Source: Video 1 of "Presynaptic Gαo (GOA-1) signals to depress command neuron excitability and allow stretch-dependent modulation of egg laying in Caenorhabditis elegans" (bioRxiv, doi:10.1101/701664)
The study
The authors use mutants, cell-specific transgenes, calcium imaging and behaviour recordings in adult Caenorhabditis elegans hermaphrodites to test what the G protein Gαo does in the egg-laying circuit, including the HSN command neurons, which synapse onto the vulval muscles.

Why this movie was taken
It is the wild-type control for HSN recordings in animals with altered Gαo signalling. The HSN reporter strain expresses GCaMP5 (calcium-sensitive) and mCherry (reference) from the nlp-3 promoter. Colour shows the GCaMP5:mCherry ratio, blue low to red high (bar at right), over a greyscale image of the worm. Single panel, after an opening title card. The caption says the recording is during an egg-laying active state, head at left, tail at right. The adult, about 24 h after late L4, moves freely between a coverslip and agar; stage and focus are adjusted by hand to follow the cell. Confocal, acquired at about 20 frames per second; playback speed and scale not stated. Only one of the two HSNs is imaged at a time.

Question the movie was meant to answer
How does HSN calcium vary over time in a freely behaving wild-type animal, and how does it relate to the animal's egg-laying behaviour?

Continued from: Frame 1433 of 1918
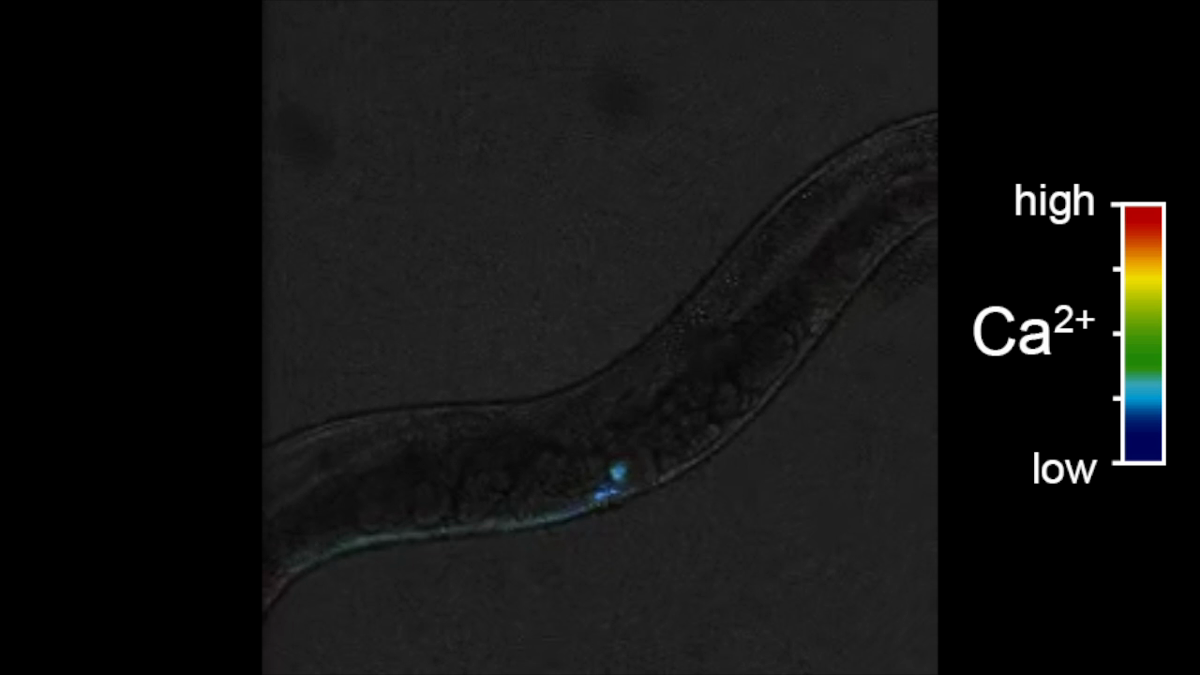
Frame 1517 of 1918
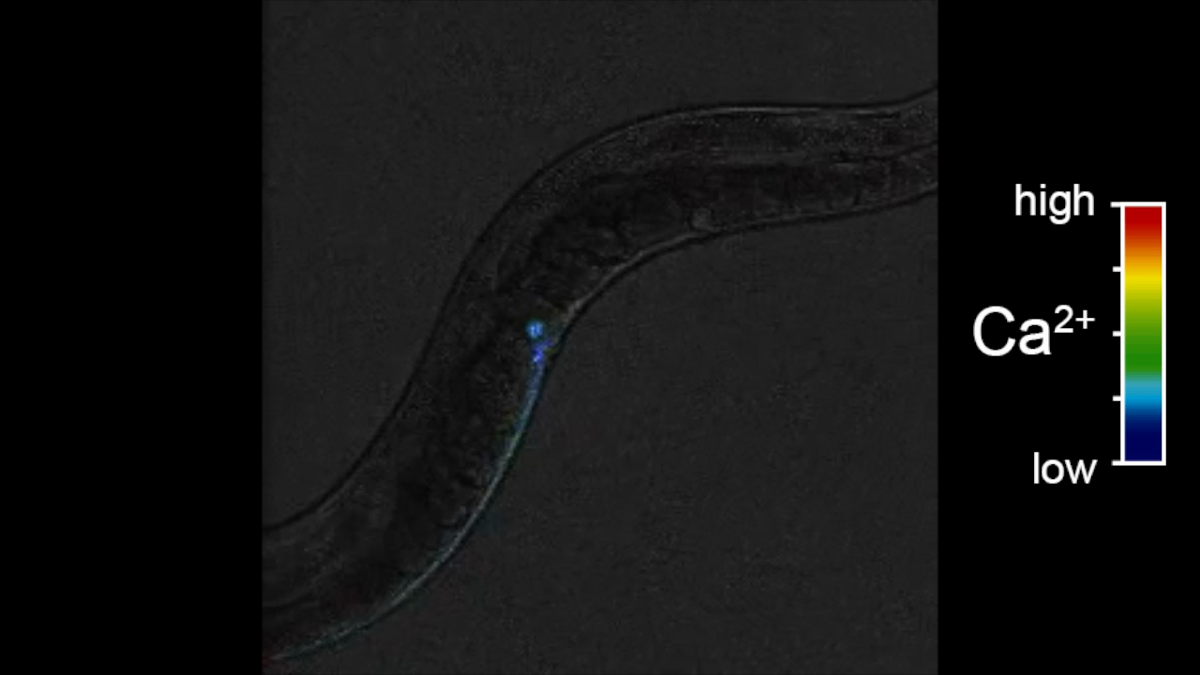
The HSN is finishing its recovery from the third transient. The synaptic region is low and reaches the bottom of the ratio scale, while the cell body drifts down from slightly raised at 1433 to close to it by 1517. This slow tail, now seen after the second and third transients, supports slower calcium clearance in the soma.

No new egg appears at the vulva, although rounded, egg-like outlines are still visible inside the body. Meanwhile a ventral bend passes the vulval region, strongest at about 1480 to 1500 and moving on tailward by 1517. In other work, weak vulval muscle twitches cluster nearer the ventrally contracted phase, whereas the activity that releases eggs starts earlier, when the adjacent body wall muscles are more relaxed (PMC5142809). The three layings here also came before the vulval region was strongly bent ventrally. A ventral bend without laying is therefore expected, and recent HSN drive is probably lacking as well.

If the spacing of roughly 430 to 450 frames holds, the next transient would begin near frame 1650; quiet now neither supports nor weakens that pattern.

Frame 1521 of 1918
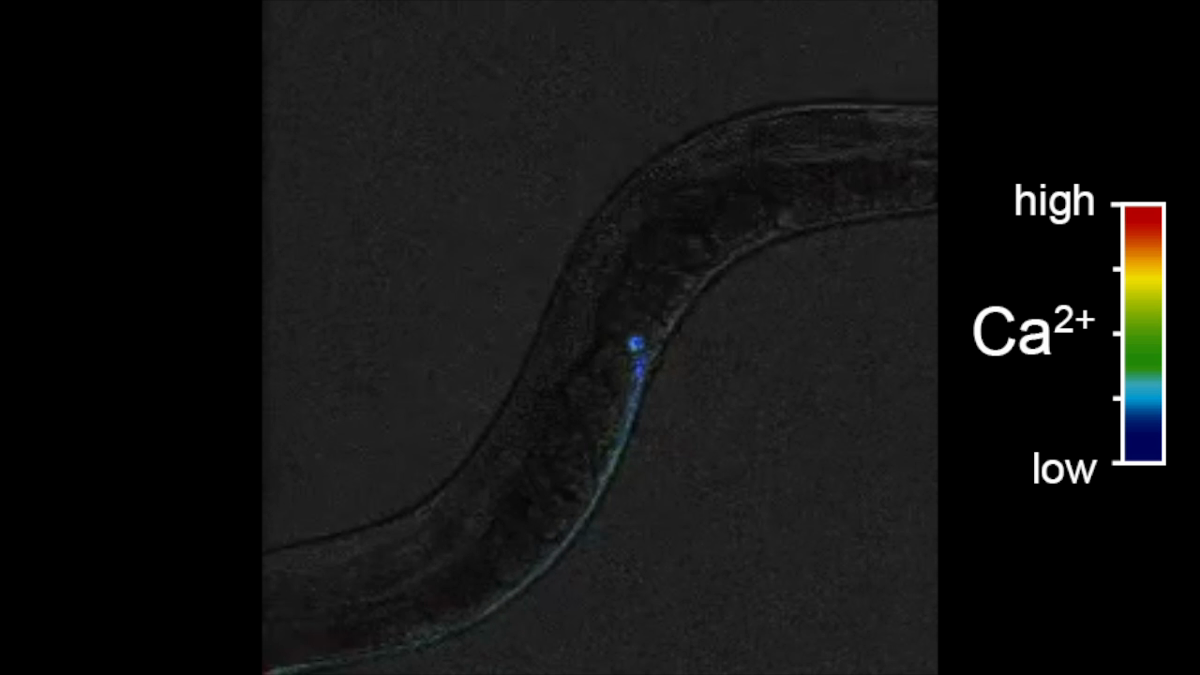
The HSN stays at rest over these four frames, with no sign of a fourth transient. The synaptic region remains at the bottom of the ratio scale, and the cell body reads only marginally lower than before, a difference within flicker. No egg appears at the vulva. The ventral bend and the neuron shift together; in a crawling worm the bend would pass along the body relative to HSN, so most of this displacement is probably stage adjustment.

The ventral line toward the head still reads slightly above the synaptic region even while both main compartments are quiet. Its dim pixels, and perhaps other processes in the nerve cord, probably contribute to that reading, so this is not evidence of axonal firing, and the line's earlier brightening is weaker support than the synaptic rise. The interval is too short to test the suggested rhythm.

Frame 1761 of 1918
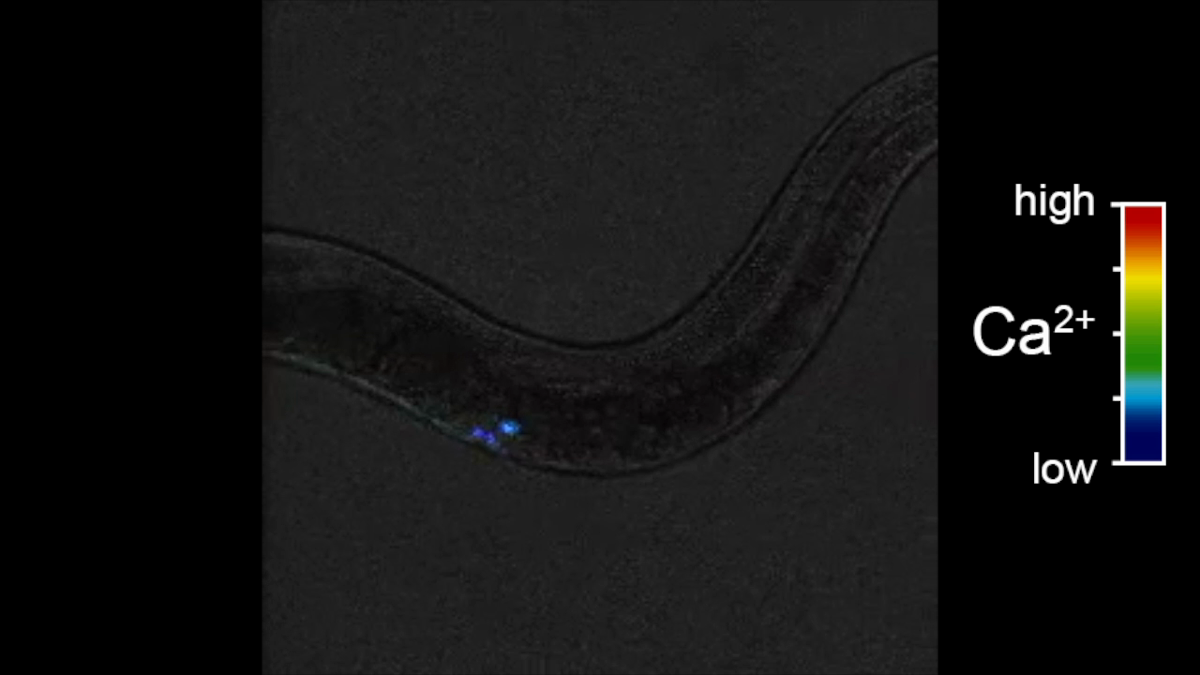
The HSN remains quiet, and the fourth transient expected near frame 1650 has not appeared by 1761. The burst has probably ended or been interrupted, since transients in other work come in bursts rather than at a fixed interval (PMC5142809). The synaptic region stays at the bottom of the ratio scale. The cell body looks slightly higher at 1681 and 1761, but without a matching synaptic rise this is not a transient.

The worm is backing up past an egg laid earlier. The egg enters view well tailward of the HSN by 1641, sits just behind it at 1681 and lies headward by 1721. It keeps its spacing from a smudge on the substrate between 1641 and 1681, so the worm is moving past it. What looks like the same pair of smudges lay near the worm around 1437 to 1497, so it has probably retraced its path to the third egg. Newly laid eggs appeared at the vulva itself, so a fresh laying is unlikely.

Rounded, egg-like outlines remain inside, and the vulval region passes through a strong ventral bend around 1681 to 1705, yet no new egg emerges. This fits vulval muscles lacking recent HSN drive, though that posture is not the one in which egg release usually starts; whether the active state is ending is not yet clear.

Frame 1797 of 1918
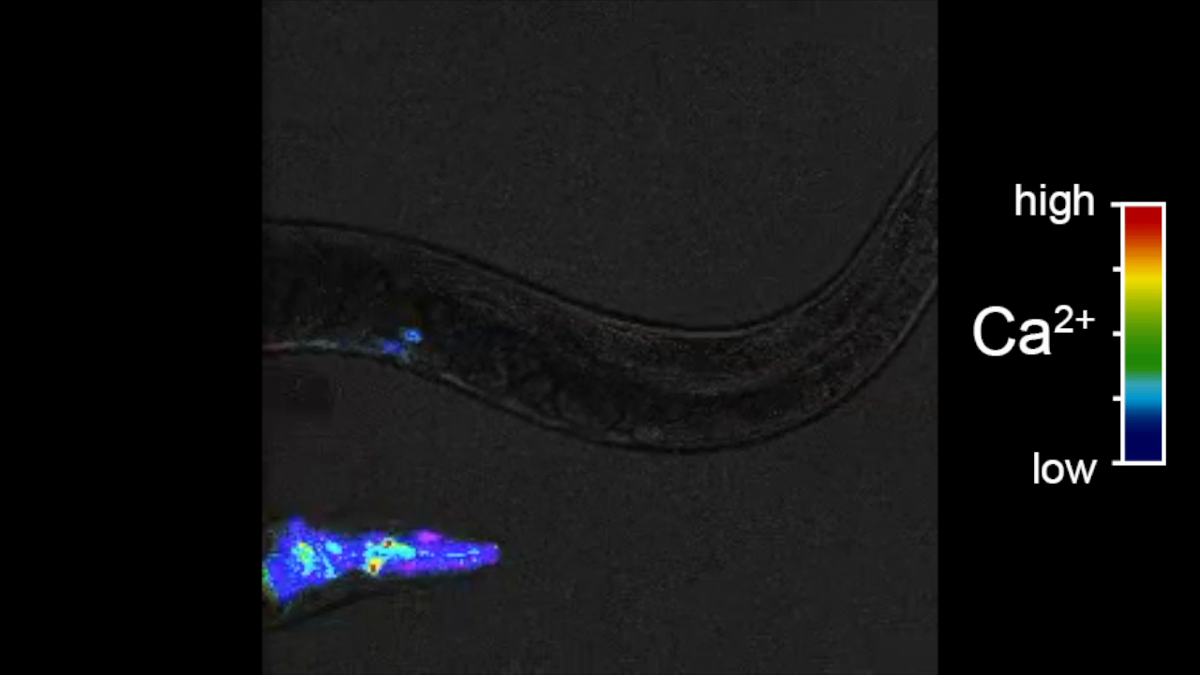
The worm has probably followed its backing-up with a deep ventral turn, while the HSN stays at rest. A tapered nose tip enters on the ventral side at frame 1781, pointing tailward, and advances alongside the body through 1797. The vulval region meanwhile moves headward relative to the body bend, so the worm is crawling forward again behind its turning head. In other work, reversals in the escape response are followed by tight ventral turns (PMC3614513). A second animal cannot be excluded, because the connecting neck is out of view.

The bright cells in the head are probably other nlp-3-expressing neurons, with streaks toward the nose that could be sensory dendrites. Their small high-ratio spots may partly reflect fast head motion between channels and say nothing about HSN.

The HSN's synaptic region remains at the bottom of the scale, with the cell body only slightly higher, and no new egg appears at the vulva. Strong reorientation therefore occurs here without a detectable HSN transient.

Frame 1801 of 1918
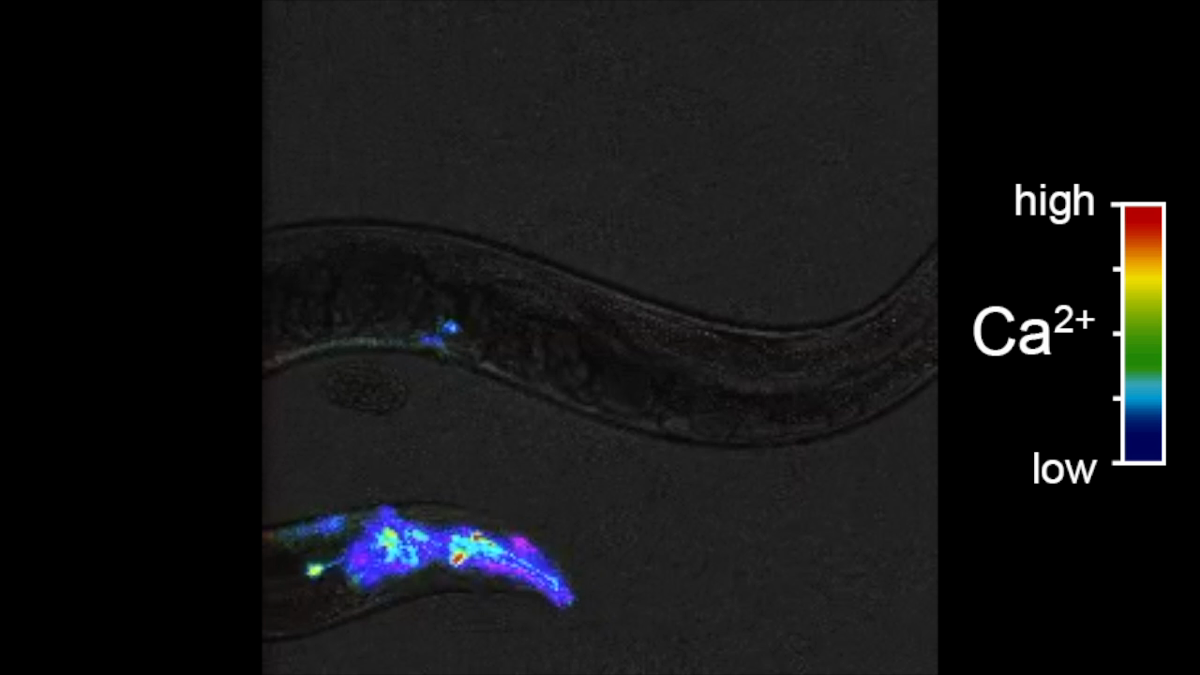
The worm continues its sharp ventral turn, and the HSN stays at rest. The head slides further tailward alongside the mid-body while the HSN moves headward relative to an egg on the agar, as expected if forward crawling carries the body through the bend. The nose, straight at 1797, now swings away from the mid-body. If the ventral side faces inward, this is a dorsal head bend, so the head muscles may be starting to straighten the turn or simply resuming side-to-side swings.

A labelled streak behind the head lies on the edge facing the mid-body. It is probably in the ventral nerve cord or its anterior ganglion, which supports one animal turning ventrally.

The egg lies headward of the vulva and apart from it, so it was probably laid earlier. With the synaptic region still at the bottom of the scale and the cell body only slightly higher, nothing suggests a fourth transient or a new laying.

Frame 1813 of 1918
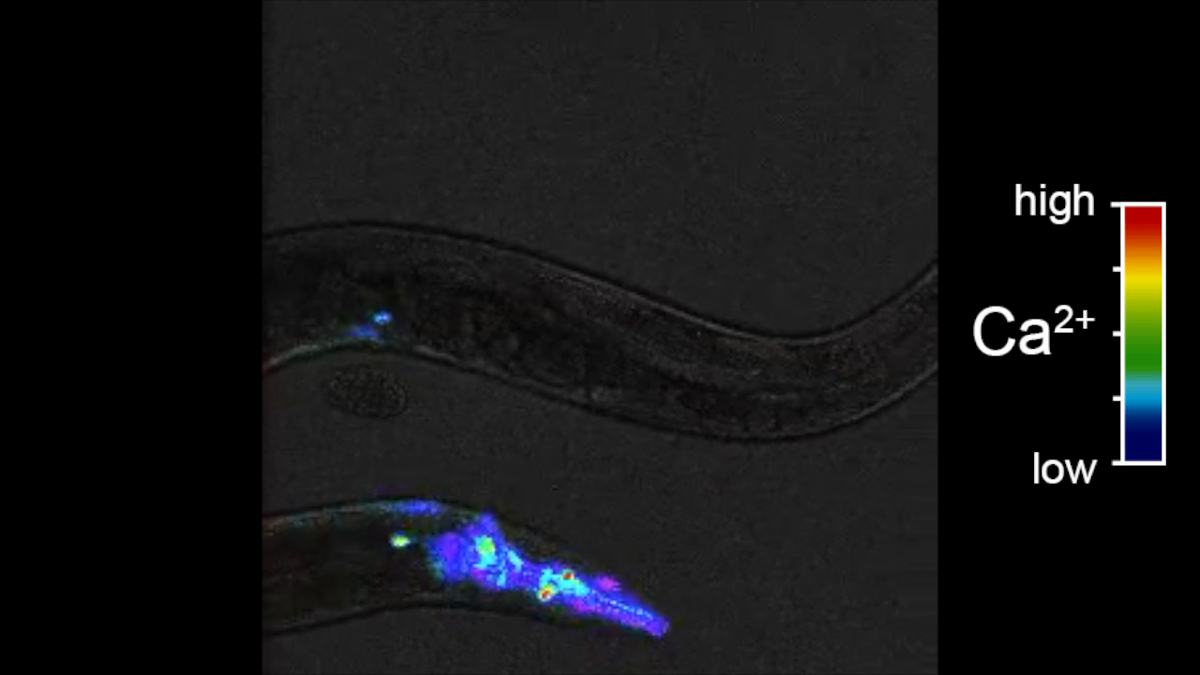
The worm keeps crawling forward through its turn while the HSN stays at rest. The head slides tailward alongside the mid-body as the HSN and vulval region advance headward past a stationary egg. The nose, bent away from the mid-body at 1801, straightens by 1807, so that bend was more likely an ordinary head swing than the start of an exit from the turn.

The egg now lies beside the vulval region only because the worm has moved up to it. It stays clear of the body wall, and the synaptic region remains at the bottom of the ratio scale. An egg near the vulva is therefore not by itself evidence of laying; the earlier cases rest on eggs newly appearing there after a calcium rise.

The paired high-ratio spots in the head stay in the same places as the head moves, which makes motion between channels a weaker explanation than I suggested. They are probably neurons with sustained higher calcium or a different reporter balance.

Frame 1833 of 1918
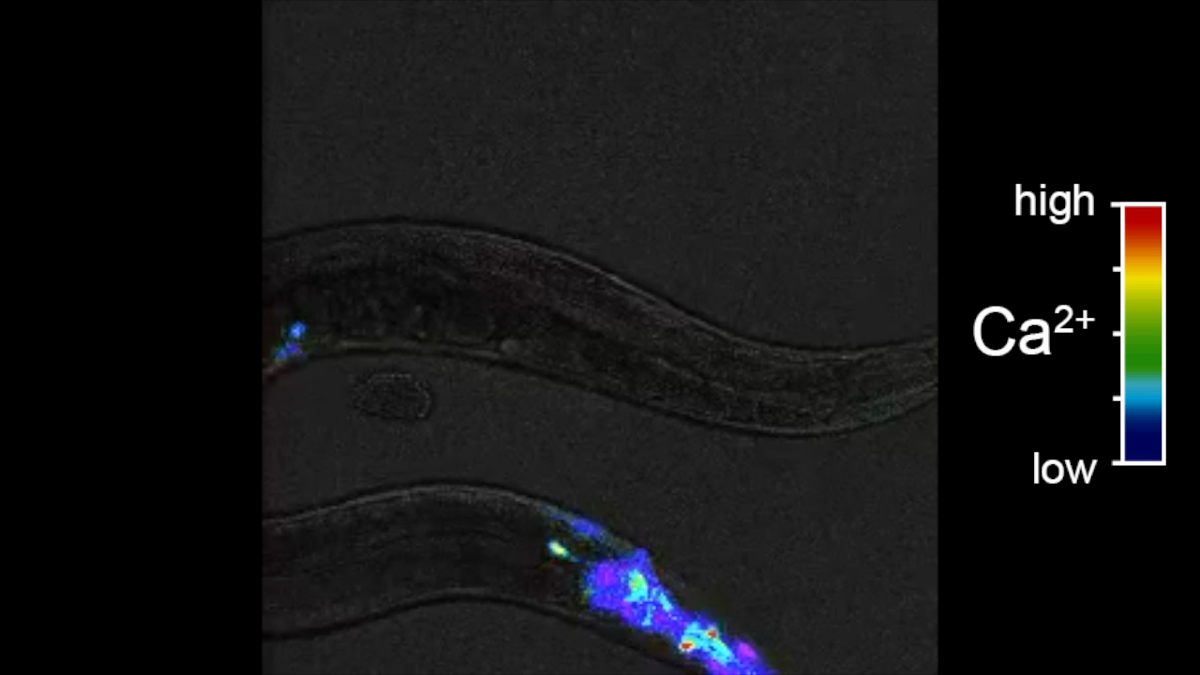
The worm keeps crawling forward out of its turn, and the HSN shows no fourth transient. Relative to the egg, head and HSN move in opposite directions by similar distances, as expected for one animal folded back on itself, which makes a second worm less likely. The bend in the neck stays nearly fixed on the agar while the body slides through it, so body wall muscles are probably passing this bend tailward. The head now points away from the mid-body, suggesting the tight turn is opening.

The egg beside the vulval region at 1813 is left tailward of the HSN by 1833. An old egg can thus also trail tailward, so that direction alone does not mark a fresh laying. The HSN's synaptic region remains at the bottom of the scale and its cell body only slightly higher. No new egg appears, though the vulva may now be just outside the view.

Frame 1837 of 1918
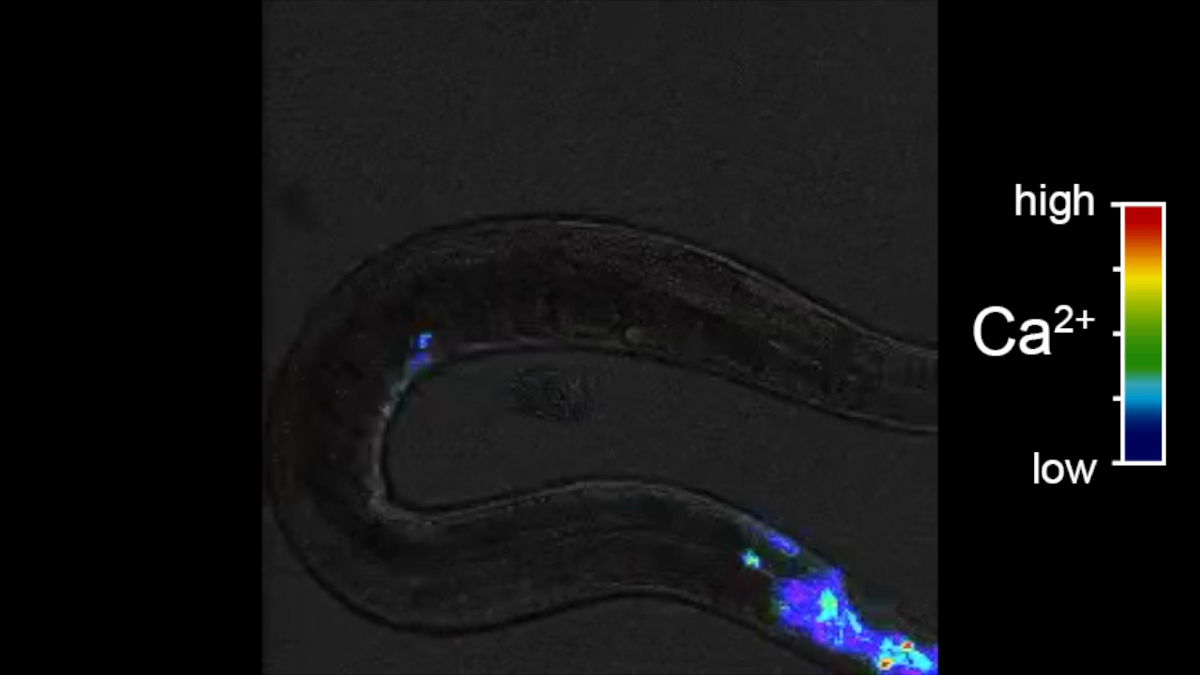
The worm is now shown to be one animal making a deep ventral turn, with the HSN still at rest. The mid-body joins the tailward-pointing head through a continuous hairpin, which settles the earlier doubt about a second worm. The HSN and the faint ventral line lie on its inner edge, so the ventral side faces inward. Relative to the stationary egg, the HSN advances headward into the bend while the head slides tailward by a similar distance, so the body wall muscles are still driving the worm forward; the rest of the shift is stage adjustment.

The region just ahead of the HSN, where the vulva should be, is back in view on the inside of this strong bend, with no new egg against it. Both HSN compartments read near the bottom of the scale. Strong ventral contraction around the vulva does not by itself expel an egg here. That is expected, since the vulval muscles probably lack recent HSN drive and, in other work, egg-laying contractions start when the surrounding body wall is more relaxed (PMC5142809).

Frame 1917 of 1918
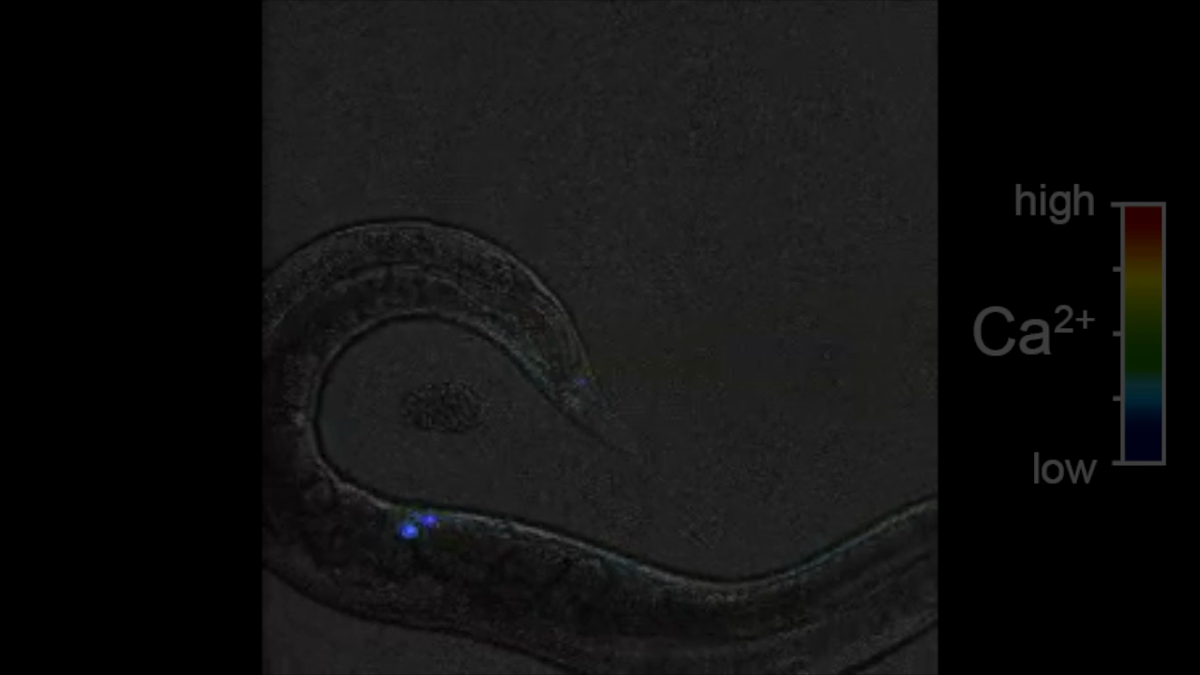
The worm finishes its deep ventral turn by crawling forward, and the HSN stays at rest to the end. Relative to the stationary egg, the bend stays almost in place while the body slides through it: the head leaves view, the HSN rounds the inside of the hairpin at about 1864 to 1877 and moves beyond it, and the tapered tail follows. The vulval region thus passes through strong ventral bending with no new egg and no calcium transient. The cell body's brief small rise at 1904 is within flicker and has no matching synaptic rise.

Across the recording, this HSN fires in discrete transients separated by near-complete rest, and each of the three is followed by egg release. About 700 frames have now passed since the last onset, against earlier gaps of 430 to 450. In other work, HSN transients come in bursts of similar spacing within active states of a few minutes (PMC5142809), so the silence probably means that this burst is over, though a longer gap within the state is possible. Gαo-dependent inhibition may be holding the cell quiet, but this control alone cannot separate inhibition from missing drive.

